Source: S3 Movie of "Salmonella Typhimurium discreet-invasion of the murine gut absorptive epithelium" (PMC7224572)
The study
The authors compare how Salmonella Typhimurium (strain SL1344) interacts with cultured epithelial cell lines and with the gut epithelium of mice, using mutants lacking secreted effector proteins of the type-three secretion system 1, and several kinds of imaging.

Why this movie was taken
It is one of a set of live series comparing wild-type and mutant bacteria on cultured cells. Here sub-confluent, non-polarized MDCK (dog kidney) cells are exposed to a mutant lacking the effectors SopB, SopE and SopE2 but retaining SipA, at about 500 bacteria per cell. Red is LifeAct, which labels host filamentous actin; green is the fluorescent bacteria (display colours chosen by the authors). Single panel, spinning-disk confocal. The printed clock is min:second, 00:00 to 40:00. The white arrowhead was added by the authors to mark a site of interest. The length of the scale bar is not stated for the movie; the matching figure panels use 20 µm.

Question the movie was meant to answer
What happens to the bacteria and to host actin where this mutant meets non-polarized cells?

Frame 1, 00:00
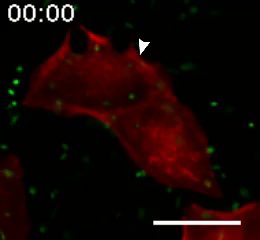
Two MDCK cells share a contact and lie among many Salmonella, with parts of other cells nearby. LifeAct reports their filamentous actin: bundles line the concave free edges and end in pointed corners, as expected of spread cells pulling between adhesion sites, while a thin line of actin marks the boundary between the two cells. Without a polarized monolayer, these cells have exposed edges as well as an upper surface where bacteria can dock.

From other work, Salmonella uses its type-three secretion system 1 to inject effectors. SopE and SopE2 activate Rac1 and Cdc42, and SopB acts through phosphoinositides and further Rho-family signalling; together they drive large, Arp2/3-dependent ruffles that engulf bacteria. SipA instead binds actin filaments, stabilizing them and protecting them from disassembly. This mutant therefore asks what SipA, with the remaining secretion machinery, can do without the main ruffle inducers.

At this moment the host cortex looks undisturbed, with no ruffle or actin collar evident around any bacterium. Some bacteria lie between cells, others touch the margins or overlap the cell bodies, including a faint one near the arrowhead, at an already actin-rich edge. Overlap in one view cannot separate bacteria on the surface from bacteria inside.

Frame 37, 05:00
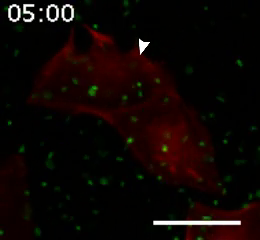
A few Salmonella already hold on to the upper MDCK cell while most others are only passing. Beside its concave free edge, a faint elongated bacterial signal is present within the first half minute, keeps its place and has become a longer, curved signal by 05:00, more than one bacterium long. A second faint signal, just inside the edge at the arrowhead, recurs in the same spot through the interval. Both shift by about 1 µm together with the host cells (if the bar is 20 µm), as bound bacteria would. In other work, adhesins such as type 1 fimbriae hold Salmonella reversibly and the type-three secretion system 1 docks it irreversibly (PMC3406100).

Most other bacteria cannot be matched between frames and show no clear shared direction, so they are probably swimming, tumbling or only briefly attached. More now overlap both cells, including a small cluster over the upper one, which fits continued arrival from the dense inoculum.

The host cytoskeleton has not visibly answered: edge bundles and the cell-cell boundary persist, and no ruffle or local actin focus forms at either held site. That is expected without SopB, SopE and SopE2. LifeAct brightens until about 01:40 and then fades in all cells together, probably through focus drift rather than actin assembly or disassembly; the held bacteria look faint at the same time.

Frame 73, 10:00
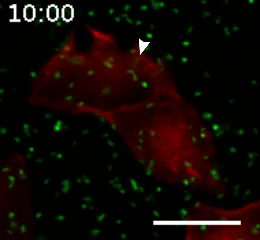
Salmonella that bound early stay on the upper MDCK cell, while the rest begin to drift past in a shared direction. The elongated signal beside the concave free edge persists through the whole interval, and so does the fainter one just inside the edge at the arrowhead, although brighter passers-by cover each at times. Such long contact makes docking the best reading at the first site and likely at the second. Their blur and faintness fit a focal plane lying somewhat above the thin cell margin.

From soon after 05:00, unattached bacteria in the medium and over both cells shift mostly the same way, typically by about 0.2 to 0.3 µm per second if the bar is 20 µm. That is far slower than the roughly 30 µm per second measured for near-surface swimming in other work (PMC3406100), so slow fluid drift probably carries them, with some tumbling or swimming added. It also explains why positions are reshuffled so quickly even as more bacteria come into view.

The host cells hold their shape. The edge bundles, the boundary and the short, thick bundles in the lower cell, probably stress fibres ending at adhesions, all persist, and neither held site gains an actin focus. LifeAct brightens and dims again across all cells together, so focus variation explains it better than bleaching or polymerization.

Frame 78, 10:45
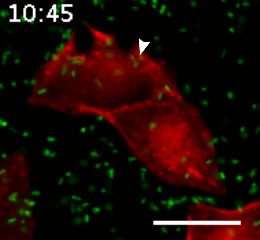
Two Salmonella sites continue as lasting contacts on the upper MDCK cell, while most bacteria drift past within seconds. The elongated signal beside the concave edge now sharpens into two parallel bacterial signals, so at least two bacteria are docked there. Just inside the edge at the arrowhead, the faint signal that has marked this spot throughout is still present, with visitors overlapping it around 10:35; one or two loosely or newly bound bacteria are the simplest reading. Whether any of them is outside or inside the cell is unresolved.

Host actin gives no clear local answer. LifeAct dims until about 10:20 and then brightens in both cells and their neighbours together, and the held bacteria sharpen with it, which fits the focal plane returning toward the cell margin rather than polymerization. A small LifeAct-rich spot at the arrowhead is not separable from that general rise. Cell outlines hold and no ruffle forms, so any SipA delivered has had no obvious effect on actin so far.

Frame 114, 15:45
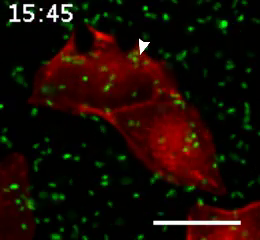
Salmonella attachment grows slowly at the two held sites on the upper MDCK cell while the rest keep drifting through. The paired signals beside the concave free edge stay for the full five minutes, and by about 14:00 another bacterial signal persists end to end with them, nearer the pointed corner. At the arrowhead, the held signal becomes two-lobed from about 13:15, probably because a second bacterium has joined. By 15:45 several brighter bacteria also overlap it; similar groups over the lower cell and the cell to its left form and scatter within a minute, so these may be visitors.

Fimbrial adhesins or the type-three secretion system's translocon could hold docked bacteria without any ruffle to trap them. The unattached bacteria move mostly the same way over cells and medium alike, at a drift pace rather than a swimming one.

Host actin still gives no clear answer: edges, junction and stress-fibre-like bundles persist, and no collar or ruffle appears at either site. The LifeAct spot noted at 10:45 has not grown into a distinct focus. Lasting contact without ruffling fits the loss of SopB, SopE and SopE2, but entry remains undetermined.

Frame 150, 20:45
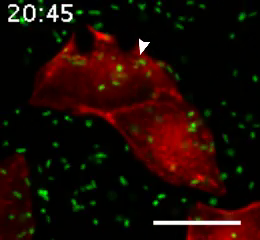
Docked Salmonella are staying on the upper MDCK cell, and a few more bind, though most others drift by. The row beside the concave free edge persists for another five minutes. Just inside the edge at the arrowhead, the crowd of 15:45 thins, leaving two signals in fixed places, best read as two held bacteria; a brighter visitor overlaps them near the end. A single bacterium settles at the base of the nearby pointed corner at about 20:05 and is still there at 20:45.

Another elongated signal holds at the base of the cell's middle, actin-rich protrusion from about 16:20 to 19:45 and then leaves, so some bindings last minutes yet remain reversible. A further bacterium lodges on the bare substrate between cells from about 16:40. Staying put therefore does not by itself require host actin or even a host cell. The bacteria now gathered over the middle of the upper cell were absent at 19:55 and are not yet evidence of docking.

Host actin shows no ruffle or distinct collar at any site, and edge bundles and the junction persist; the late LifeAct brightening is shared by all cells. Such long contact should probably allow effector delivery, so any SipA acting here has made no actin change resolvable in this view.

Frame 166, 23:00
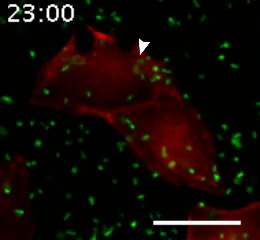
Docked Salmonella hold their places on the upper MDCK cell while drift turns over the rest. The row beside the concave free edge, the bacterium at the base of the pointed corner and the small pair just inside the edge at the arrowhead all persist throughout. One bacterium also remains fixed on the substrate between cells. The bacteria over the middle of the upper cell at 20:45 had dispersed by about 21:55, so those contacts were transient.

A crowd approaches from the medium at about 22:40, drifting with the general flow, and by 23:00 lies around and beside the arrowhead pair, including an arc-like signal that overlaps it. It was absent at 22:35, so it is probably another passing group.

LifeAct dims in all cells together while the held bacteria also fade, as expected if the focal plane rises above them. No LifeAct focus, ruffle or change of cell outline can be assigned to the arriving bacteria, so the host cortex shows no response at this stage. Whether the held bacteria are inside cannot be told.

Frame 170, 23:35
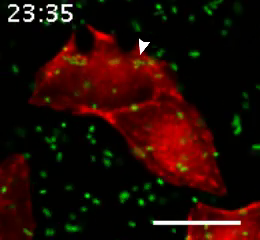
Most of the Salmonella crowded around the arrowhead site were passing visitors: by 23:15 those nearer the cell's outer edge have left, and others lie deeper over the upper MDCK cell before dispersing, carried the same way as the bacteria in the medium. The held signals just inside the edge outlast them and are still there at 23:35 with neighbours beside them. The signal beside the concave edge also stays put and looks like several bacteria packed side by side, with one bacterium still fixed at the pointed corner next to it. Over the lower cell, by contrast, bacteria move on within about ten seconds, so contact there remains brief.

The held bacteria survive a crowd sweeping over them without being dislodged, which sets firm binding apart from mere slowing near the surface.

LifeAct brightens in all cells together and the held bacteria sharpen with it, again suggesting focus. No ruffle or collar follows the crowd's passage. The host cells keep their edges and junction, consistent with docking without large-scale actin remodelling; whether the held bacteria have entered is still unresolved.

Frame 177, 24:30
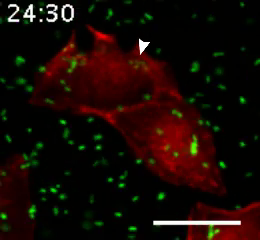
Salmonella are now holding as a small group at the arrowhead site, not just as a pair. Several closely spaced bacterial signals stay just inside the upper MDCK cell's edge from 23:35 to 24:30, so some of the neighbours seen at 23:35 had probably docked too. The packed row beside the concave edge and the bacterium at the pointed corner also persist. A brighter bacterium reaches the row's inner end by about 24:05, and brighter signals overlap the row again up to 24:30, probably visitors. Bacteria already held may favour further docking, but the movie does not establish this.

A bright clump outside the lower cell, probably one aggregate, reaches that cell's margin by about 24:15 and lies over its body by 24:30. It keeps pace with the bacteria around it, so it is probably carried by the fluid, and it provokes no visible actin response.

LifeAct dims in all cells together while the held bacteria fade, again suggesting focus. The held groups have no distinct collar or ruffle, so multiple bacteria retaining SipA have still not produced obvious actin remodelling. Their fainter signal could reflect depth, but does not prove entry.

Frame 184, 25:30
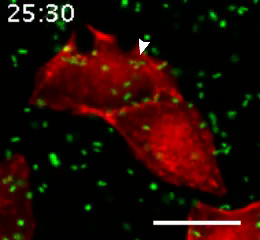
Salmonella that have docked mostly stay put while unattached bacteria are carried past, a contrast made clear by the bright clump. It crosses the lower MDCK cell, leaves over the opposite free edge by 25:05 and keeps going the same way through open medium, so its contact, if any, was too weak to hold it. Several bacteria around it shift in roughly the same direction between 25:15 and 25:20, as expected of fluid drift.

On the upper cell, the small group at the arrowhead and the bacterium at the pointed corner persist. The packed row also persists but changes its arrangement: once the brighter bacteria that overlapped it around 24:30 have moved off past the cell edge, a gap remains in its lower line. One held bacterium was probably displaced along the row or pulled off, so not every docked bacterium is locked in place, and at least that one was probably still outside. Bacteria gather along the cell-cell boundary from about 25:15, but too recently to call docked.

LifeAct brightens in all cells together, again probably from focus. Neither held group gains a distinct ruffle or collar, so attachment continues without obvious actin remodelling, and entry remains undetermined.

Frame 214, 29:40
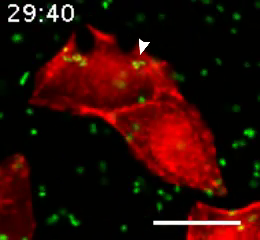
Most Salmonella docked on the upper MDCK cell remain fixed for another four minutes while the crowd around them turns over, but the row shows that attachment can still be lost. One bacterium in its lower line, steady until about 27:00, is gone by 27:20, and the rest settle into a thinner, zigzag chain. It left or shifted without any ruffle beside it, which suggests that it had been on the surface rather than internalized. The bacterium at the base of the pointed corner and the arrowhead group stay throughout. By contrast, the bacteria along the cell-cell boundary have mostly gone by 27:35, and clumps touching the lower cell's outer margin do not stay.

The arrowhead group looks larger at 26:55 and 27:35, then compact again, as if visitors joined and left a stable core of about three. The small angular corner of the host edge nearby keeps its shape and is no brighter relative to the rest of the cell, so it is not a response to these bacteria.

The late LifeAct brightening is shared by all cells, and no collar or ruffle surrounds the bacteria. Clustered docking alone is therefore still not enough to provoke obvious ruffling, and entry remains unresolved.

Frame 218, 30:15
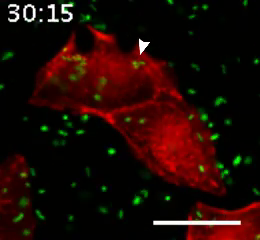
Unattached Salmonella are now being carried across both MDCK cells in the same direction, which strengthens the case for fluid drift and shows how anchored the docked ones are. Along the lower cell's outer margin, a loose clump and several single bacteria approach together, and one that paused at the edge from about 30:00 to 30:05 lies further over the cell body by 30:15. Others travel steadily over the upper cell toward the packed row, where a string of newcomers now lies. Bacteria that keep pace with those in the medium are probably still outside, gliding over the host surface or suspended above it.

The packed row, the small arrowhead group and the single bacterium at the pointed corner hold still against this movement, so firm attachment or entry could explain them. Host actin does not distinguish the two: LifeAct dims in all cells together, the small angular corner beside the arrowhead persists without growing, and no ruffle or collar forms.

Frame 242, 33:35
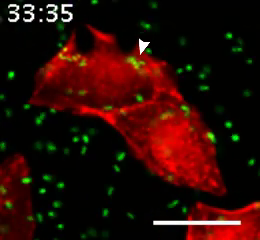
Salmonella attachment stays confined to a few sites on the upper MDCK cell, although both cells meet a similar stream of bacteria, and the row now gains a member. The newcomers strung below it at 30:15 have gone by 30:50. At about 32:00 a bacterial signal appears at its outer end, close to the pointed corner, and remains to 33:35. It was absent one frame earlier, so it more likely arrived from outside than grew by division in place. The rest of the row, the bacterium at the pointed corner and the arrowhead group hold throughout. Visitors join the arrowhead group at about 31:20 and leave. It looks larger again at 33:35, which is too recent to count as new docking.

Over the lower cell, bacteria are numerous at 30:50 and 32:30, but none clearly keeps its place. Bacterial supply therefore does not seem to limit docking. Local differences in the host surface, or help from bacteria already held, could explain why a newcomer binds beside the row, but one pair of cells cannot decide.

LifeAct dims and recovers in all cells together, and the angular corner beside the arrowhead does not grow. Without SopB, SopE and SopE2, prolonged docking still provokes no visible ruffle or collar; entry remains undetermined.

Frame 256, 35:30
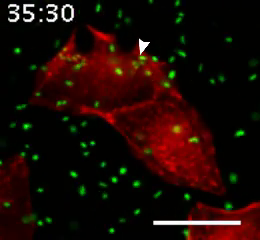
Docked Salmonella keep their places on the upper MDCK cell while visitors turn over. The enlargement of the arrowhead group at 33:35 was temporary: by 33:50 it is back to a compact set of about three signals, whose arrangement holds through 34:50 and is still partly recognizable at 35:30 among new arrivals. The packed row and the bacterium at the pointed corner also persist. The lower cell again retains none clearly; a cluster over its middle at 34:15 has gone by 34:35.

At 35:30 the docked bacteria dim along with LifeAct in all cells, while many passing bacteria, even some over the same cell, stay bright. If focus moved, docked bacteria probably lie nearer the level of the host actin than the visitors do. That fits close attachment to the thin cell margin or entry, and does not distinguish them.

No ruffle or collar forms, so SipA without the main ruffle inducers still produces no resolvable actin change here.

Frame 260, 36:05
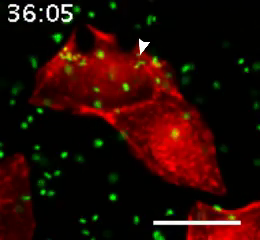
Salmonella at the arrowhead lose one of their number while others pass over both MDCK cells. The compact core, a trio for at least seven minutes, is joined by visitors at 35:30, and as they leave one lobe goes too: by about 35:45 the core is a bent chain of two elongated signals, and it stays so at 36:05 although the focus has recovered. A bacterium held that long and then lost, with no change in the host outline, was probably still outside the cell, so at least some docking here is reversible attachment. The packed row and the pointed-corner bacterium remain. Several signals at the angular corner beside the arrowhead are too recent to call docked.

One bacterium near the middle of the lower cell at 35:30 moves steadily across, passes the free edge between 35:50 and 35:55, and continues the same way into open medium with little change of pace. A second follows behind, and the one over the middle at 36:05 is a later arrival. Fluid drift probably carries most of them just above the cell.

The packed row regains brightness along with LifeAct in all cells, while some bacteria in the medium blur, supporting the view that docked bacteria lie near the actin's level. No collar or ruffle forms, and entry remains unresolved for those that stay.

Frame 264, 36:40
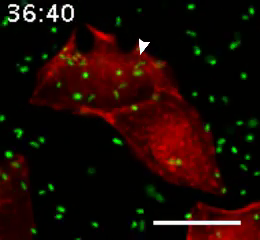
Drift, not docking, still accounts for most encounters between Salmonella and these MDCK cells. The bacterium over the middle of the lower cell at 36:05 glides to its free edge by about 36:30 and lies just outside by 36:40, while bacteria in the gap move the same way, some on over the neighbouring cell. If the scale bar is 20 µm, it travels at roughly 0.4 µm per second, far slower than the tens of micrometres per second typical of swimming Salmonella. It was probably carried along outside the cell, perhaps with weak surface contacts.

On the upper cell, the packed row and compact arrowhead core keep their places, but the group at the angular corner scatters by 36:15, so those were visitors. A brighter bacterium beside the arrowhead core at 36:40 is too recent to call docked.

The row dims together with LifeAct in all cells, again fitting a shared focal level. No collar or ruffle forms, and entry remains unresolved.

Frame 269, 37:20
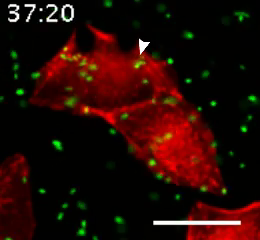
Unattached Salmonella cross the lower MDCK cell as a loose group without stopping, further evidence that drift limits contact here more than a shortage of bacteria. Bacteria just outside its medium-facing edge at 36:40 are over the cell by 36:55, near its middle by 37:05, and spread toward the opposite margin by 37:20. If the bar is 20 µm, that is again roughly 0.3 to 0.4 µm per second, so the cell body neither traps them nor clearly slows them. They probably ride just above its surface.

On the upper cell, the brighter bacterium beside the arrowhead core had moved off by 36:50 and was a visitor, while the core keeps its arrangement. The packed row also stays; the bacteria strung beside it at 37:20 are too recent to call docked.

The row and core brighten with LifeAct in all cells by 37:20, again fitting a shared focal level rather than new actin. No collar or ruffle forms, and attachment versus entry remains unresolved.

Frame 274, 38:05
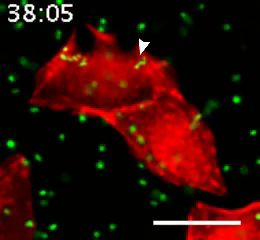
Passing and docked Salmonella now separate clearly on the upper MDCK cell, and the arrowhead chain gains a member. The bacteria strung beside the packed row at 37:20 bunch together, drift over the cell toward its far free edge by about 37:45, and appear to leave by 38:05, so they were visitors. The row and the pointed-corner bacterium do not move. At the arrowhead, bacteria crowd the outer end of the chain around 37:40 to 37:45; most move off, but a dim signal stays as an upturned outer end, making about three signals again. It is probably a new arrival bound beside those already held, though still too recent to be sure.

At 38:05 the held bacteria look crisp along with the LifeAct-rich edges, whereas several over the cell body are dim and blurred. This supports the view that visitors ride above while docked bacteria sit close to the thin margin's actin, on or inside the cell.

A loose string of bacteria drifts in from the medium and now overlaps the lower cell's edge, too recently to call docked. Even with the sharper view, no ruffle or collar surrounds the held bacteria, and entry remains unresolved.

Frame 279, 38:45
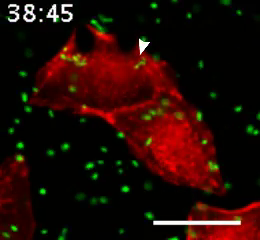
Flow continues to carry unattached Salmonella across both MDCK cells without the cells capturing them. One bacterium can be followed over the upper cell: it lies over the body at 38:05, nears the far free edge by 38:35, and by 38:45 is at or just beyond it, at about 0.3 to 0.4 µm per second if the bar is 20 µm. The string overlapping the lower cell's edge at 38:05 did not dock there either. Its bacteria probably moved inward and are among the loose cluster now near the cell-cell boundary.

Visitors touch the arrowhead chain at 38:20 and leave by 38:30. Its two inner signals keep their places, while the dim outer one swings from upturned toward the line of the others, as a bacterium tethered at one end would. The packed row also holds, with extra signals at its inner end that are too recent to call docked. Several bacteria linger along the upper cell's actin-rich protrusion from 38:30, a candidate new contact that could still be passing. No ruffle or collar forms there or at the held sites, and entry remains unresolved.

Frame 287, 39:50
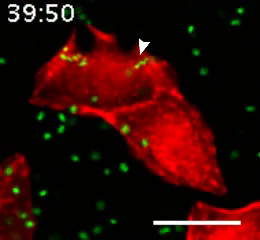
The movie nears its end with Salmonella held only at the established sites on the upper MDCK cell and one spot on the bare substrate, while flow clears away most of the rest. The bacteria on the actin-rich protrusion shift past its tip by 38:55 and are gone by 39:10, so that candidate contact was passing. Those near the cell-cell boundary also disperse; a few drift over the upper cell toward its medium-facing edge. At 39:50 the lower cell carries just two bacteria near its margin, showing how little of that long traffic became lasting attachment.

The packed row, pointed-corner bacterium and arrowhead chain remain. They sharpen as LifeAct brightens in all cells, again placing them near the thin margin's actin. The dim outer member of the chain has now stayed for about two minutes and lies in line with the others, so it probably docked there. A further signal beyond it at 39:25 is gone ten seconds later and was a visitor.

Even this sharp view shows no ruffle or collar. Without SopB, SopE and SopE2, the mutant therefore keeps lasting contacts without large actin remodelling; discreet, SipA-assisted entry is possible but undetermined without distinguishing outside from inside.

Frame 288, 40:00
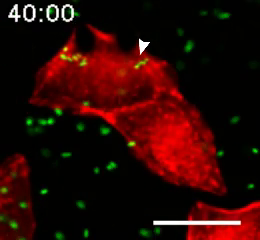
The movie ends with the Salmonella divided into a few firmly held bacteria and many that the flow carries past. Over these ten seconds, bacteria in the medium and over both MDCK cells shift the same way, mostly by 2 to 3 µm if the bar is 20 µm. The two near the lower cell's margin do not stay: one has probably moved to the very edge and the other out into the medium, so that cell ends with no clearly docked bacterium.

The packed row, pointed-corner bacterium and arrowhead chain do not move, and the chain keeps its three aligned signals. A faint blur beyond its outer end at 39:50 is gone and was probably a visitor.

No ruffle or collar surrounds these bacteria, some held for much of the movie. Without SopB, SopE and SopE2, the mutant can still anchor stably, but large actin remodelling does not follow. In other work, the same effector combination enters HeLa cells appreciably without pronounced ruffles (PMC5023170), so quiet entry here would be no surprise. This view cannot show it, because attached and internalized bacteria look alike.

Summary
Salmonella lacking SopB, SopE and SopE2 met two spread MDCK cells mostly through brief contacts. From soon after 05:00, a slow shared drift (typically 0.2 to 0.4 µm per second if the bar is 20 µm) carried most bacteria across cells and medium alike. Few were held, nearly all at the upper cell's margin. A signal beside its concave edge was present from the first half minute and became a packed row; a faint signal at the arrowhead was there as early and became a small group by 24:30. A bacterium at the nearby pointed corner stayed from about 20:05. Membership changed: the row lost a member at about 27:10 and gained one at about 32:00, and the arrowhead trio lost one at about 35:45 and gained another at about 37:40. The lower cell kept none clearly, while one bacterium stuck to bare substrate from about 16:40.

Host LifeAct-labelled bundles, the cell-cell boundary and overall cell shape persisted. LifeAct changed brightness in all cells together, and held bacteria sharpened and faded with it, so focus explains it better than polymerization. Lasting contact, presumably through adhesins or the type-three translocon, did not lead to visible large-scale actin remodelling.

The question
The movie answers partly. For actin the answer is clear at this resolution: no large ruffle or distinct collar appears at sites occupied for the whole movie (compare 05:00, 20:45 and 40:00). LifeAct around them, relative to the same cell, does not rise beyond slow changes of some 10 to 20%. In the companion wild-type movie of non-polarized MDCK cells, LifeAct at bacterial clusters rises two- to threefold as ruffles form. The bacteria's fate is not answered. Held ones sharpen with the host actin (38:05, 39:50), which fits attachment or entry; those lost after minutes were probably outside. In HeLa cells the same effector combination enters appreciably without pronounced ruffles (PMC5023170). In companion movies the authors use an arrowhead for entry without a visible ruffle, so they may read this site that way. SipA's own contribution needs a SipA-deficient comparison.

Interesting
1. Held bacteria lie near the upper cell's margin, close to actin-rich corners, although both cells meet many bacteria. Membrane tension, local receptors, topography or slower flow near edges could favour docking. The location is clear, but the preference is uncertain with two cells. Mapping docking across many cells, with flow controlled and edge geometry set by micropatterns, would test it.

2. Newcomers bind beside bacteria already held (row at about 32:00, arrowhead at about 37:40). Both appear within a frame or two, so arrival is more likely than division. Held bacteria may help others dock, or the site itself may be sticky. My confidence in the arrivals is high, in either cause low. Mixed fluorescent strains and faster z-stacks would separate these.

3. Lasting docking occurs without visible ruffling and is partly reversible, so anchoring may be separable from actin remodelling. The bacterium on bare substrate shows that immobility alone proves neither receptor binding nor entry. Inside-outside staining, with adhesin, translocon and SipA mutants, would show what anchors the bacteria and which of them enter.

